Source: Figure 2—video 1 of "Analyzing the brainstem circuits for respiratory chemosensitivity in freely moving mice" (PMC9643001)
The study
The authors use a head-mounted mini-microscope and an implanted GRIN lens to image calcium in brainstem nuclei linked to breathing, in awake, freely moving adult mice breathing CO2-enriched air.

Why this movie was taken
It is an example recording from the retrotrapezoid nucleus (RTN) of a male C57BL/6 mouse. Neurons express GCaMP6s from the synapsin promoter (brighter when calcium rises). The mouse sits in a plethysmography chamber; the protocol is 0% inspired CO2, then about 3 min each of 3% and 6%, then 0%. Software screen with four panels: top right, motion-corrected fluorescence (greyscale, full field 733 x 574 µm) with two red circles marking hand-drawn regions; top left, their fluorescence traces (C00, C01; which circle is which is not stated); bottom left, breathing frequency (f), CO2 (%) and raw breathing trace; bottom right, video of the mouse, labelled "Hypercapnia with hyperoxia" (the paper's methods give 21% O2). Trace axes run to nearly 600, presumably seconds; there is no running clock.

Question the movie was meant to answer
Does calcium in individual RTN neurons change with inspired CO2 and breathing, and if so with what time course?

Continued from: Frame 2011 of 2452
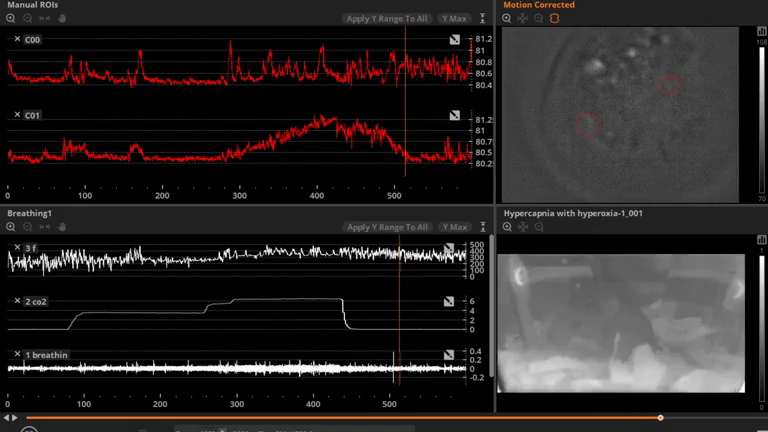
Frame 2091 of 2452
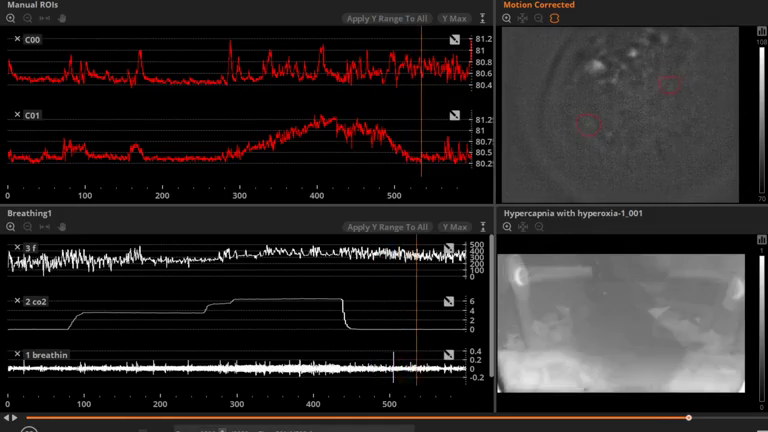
C01 completes its return to rest by about 517 s and stays there for the remaining time while the mouse remains vigorously active in CO2-free air, repeatedly changing position and rearranging its nest. This extends the single-movement test: sustained activity does not drive C01 here, which strengthens CO2-related input as the main explanation for its large ramp at 6%. It also makes arousal a poorer explanation for its small humps during activity around the 3% step, and leaves displaced tissue or diffuse neuropil as the likelier source of those.

C00 instead keeps fluctuating above its quiet level from the 3% step, and the left-hand patch is brighter than it was then, consistent with continuing motor or arousal input. Residual tissue motion could add to the fluctuations, although the field holds its position better here than in the previous minute. Breathing frequency remains raised and unsteady while C01 is low, so faster breathing does not require raised C01 calcium. The uncircled cluster stays bright without a common change.

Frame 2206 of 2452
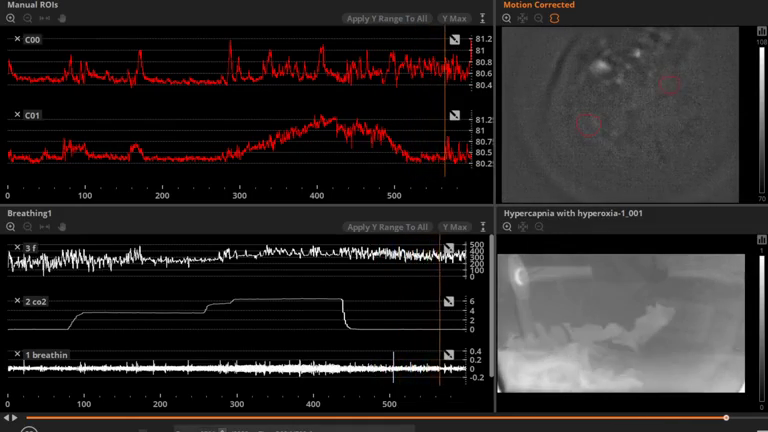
C01 stays near its resting calcium for almost all of these 30 s of CO2-free activity, and its trace lifts only at the very end, near 565 s. The mouse keeps changing position and rearranging its nest throughout, so general activity still does not reliably raise C01.

The lift begins with a large movement in the last second or two, which leaves the nest material in a new arrangement, and the whole field shifts by about 10 µm at the same moment. No cell becomes visible in the right-hand circle. CO2 was withdrawn about two minutes earlier, making renewed chemical drive unlikely. Displaced tissue is therefore the likelier source, and a brief motor or arousal input remains only a possibility.

C00 continues to fluctuate at a raised level, and breathing frequency remains high and unsteady. Both fit a persistently active animal. The uncircled cluster shows no sustained common rise.

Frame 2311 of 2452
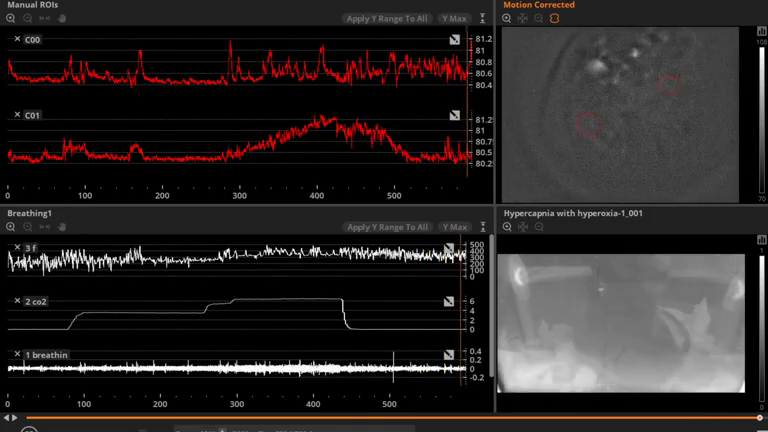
C01's trace makes brief rises in CO2-free air, but they look like displaced tissue more than firing. It jumps near 565-571 s, at its sharpest to roughly half the height of the 6% ramp, and again near 583 s, each time falling within seconds. At 568 and 583 s the whole cluster is thrown out of place, by nearly 50 and then nearly 30 µm, enough to carry C01's cell to the edge of its circle or beyond, and no distinct cell lights up there once this is allowed for. A transient input from arousal or posture cannot be excluded, but these rises are not good evidence for one.

The mouse stays active throughout, and the nest material ends up in a very different arrangement. A bright spot high in the chamber, probably light from the head-mounted microscope, moves across it from about 572 s onward, which suggests rearing or exploring with the head raised. Such head movements could jolt the tissue under the lens.

C00 keeps fluctuating, and breathing frequency remains raised and unsteady. C01 sustained its signal for minutes, as a distinct bright cell, only around the 6% step, so that ramp remains the best evidence for CO2-related drive.

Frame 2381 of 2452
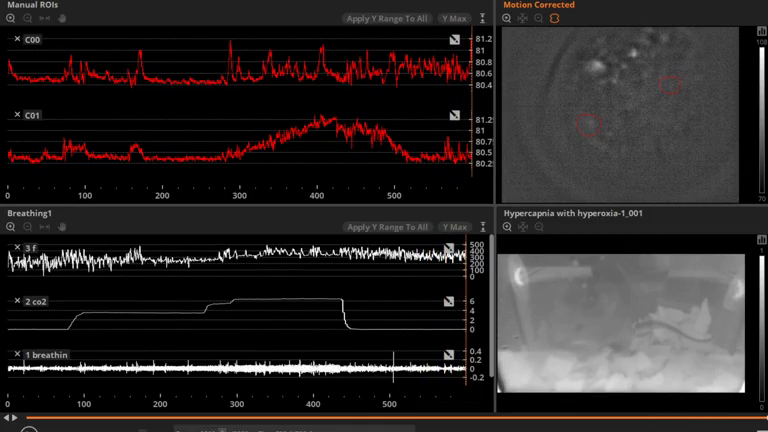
C01 ends the recording near its CO2-free baseline, about two and a half minutes after CO2 withdrawal, so its large response to 6% CO2 was reversible. Its trace makes one more small bump near 595 s during movement, and the right-hand cell stays lost in background. C00 instead ends above its quiet level, and the left-hand cell brightens again as the mouse makes its last large movements near 597-599 s. Breathing frequency stays above the roughly 250 per minute seen at rest during the 3% step for nearly all of this time. Persistent arousal or activity probably sustains both, since no CO2 is being added.

Playback then stops at the end of the traces, so the stillness that follows is a held image and not evidence of rest.

Together, C01 behaves like a slow, CO2-responsive neuron whose smaller bumps mostly accompany shifts of the tissue, whereas C00 mainly follows behaviour. One exposure in one mouse, without tissue pH measurements, cannot show whether C01 senses acid itself or inherits network drive. The uncircled cluster remains bright.

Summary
RTN neurons help match breathing to blood CO2; in other work, some sense acidity directly and also receive carotid body input. Here, two circled neurons behaved differently; brightness in the circles shows that left is C00 and right is C01. In CO2-free air (0 to about 78 s), both had mostly low calcium. C01's trace made low humps near 72-103 and 158-175 s, about a third of its later peak. The first began some 6 s before CO2 rose, and both came with activity, a shifted field and no distinct cell. C00 fired brief transients, mostly while the mouse was active. Both then stayed quiet at about 3.5% CO2 until about 276 s.

After CO2 rose in two stages toward 6% (about 256-297 s), C01's calcium climbed from about 285 s and peaked near 400-425 s. Breathing became faster and deeper by about 276 s, before that climb. C00 fired transients around movements, notably near 288 and 405 s. CO2 was withdrawn near 438 s, but C01 was still near 90% of its peak at 450-456 s, passed half near 494 s and neared baseline by about 515 s. C00 kept fluctuating in the active mouse. Slow acid or network drive probably explains C01's ramp; behavioural input probably drives C00.

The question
The movie answers partly. C01's calcium changes with inspired CO2, but slowly: it shows no sustained response at 3% (frames 671 and 1036), a ramp at 6% that takes about 90 s to reach half (frames 1201 to 1601), and a decline whose half-point lags CO2 withdrawal by about 55 s (frames 1931 and 2006). The ramp is a distinct cell brightening while the uncircled cluster does not, and calcium-insensitive GFP recorded in the same study shows brief deflections but no such ramp. C00 shows no sustained CO2 response; its transients fit behaviour better (frames 736, 1201, 1601 and 1631).

Neither cell simply follows breathing frequency, which rises before C01 and stays raised while C01 is low (frame 2091). Whether calcium follows individual breaths cannot be judged at this scale. With one exposure in one mouse and residual motion, the movie cannot show direct acid sensing or cause.

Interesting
1. Breathing rises before C01 does, and C01 outlasts the gas. Faster sensors may start the ventilatory response while C01 follows slower brain acidity; in humans, carotid bodies respond faster than central chemoreceptors [PMC12061692]. The order is fairly clear, the mechanism a guess. The sudden narrowing of the breath trace near 435 s is not evidence for it, because it precedes the measured CO2 fall. Carotid body denervation with simultaneous tissue pH recording could test the idea.

2. C00's transients often accompany abrupt movement, with or without CO2, and the largest near 171 and 288 s occur with the tissue in register. Motor or arousal inputs may reach cells in and around the RTN. I am moderately confident for C00. C01's brief rises near 568 and 583 s coincide with field jumps of nearly 50 and 30 µm and are probably optical. A calcium-insensitive reference fluorophore, scored behaviour and EEG would help.

3. Several uncircled cells stay bright through rest, activity and CO2, without a shared ramp, though some fade to half or less over ten minutes. They may be tonically active, non-chemosensory neurons, or simply express more GCaMP6s or be autofluorescent; the fading could be bleaching, focal drift or falling calcium. Brightness alone cannot decide, so confidence is low. Extracting their traces after better motion correction, then staining for Phox2b and other markers, could separate these.

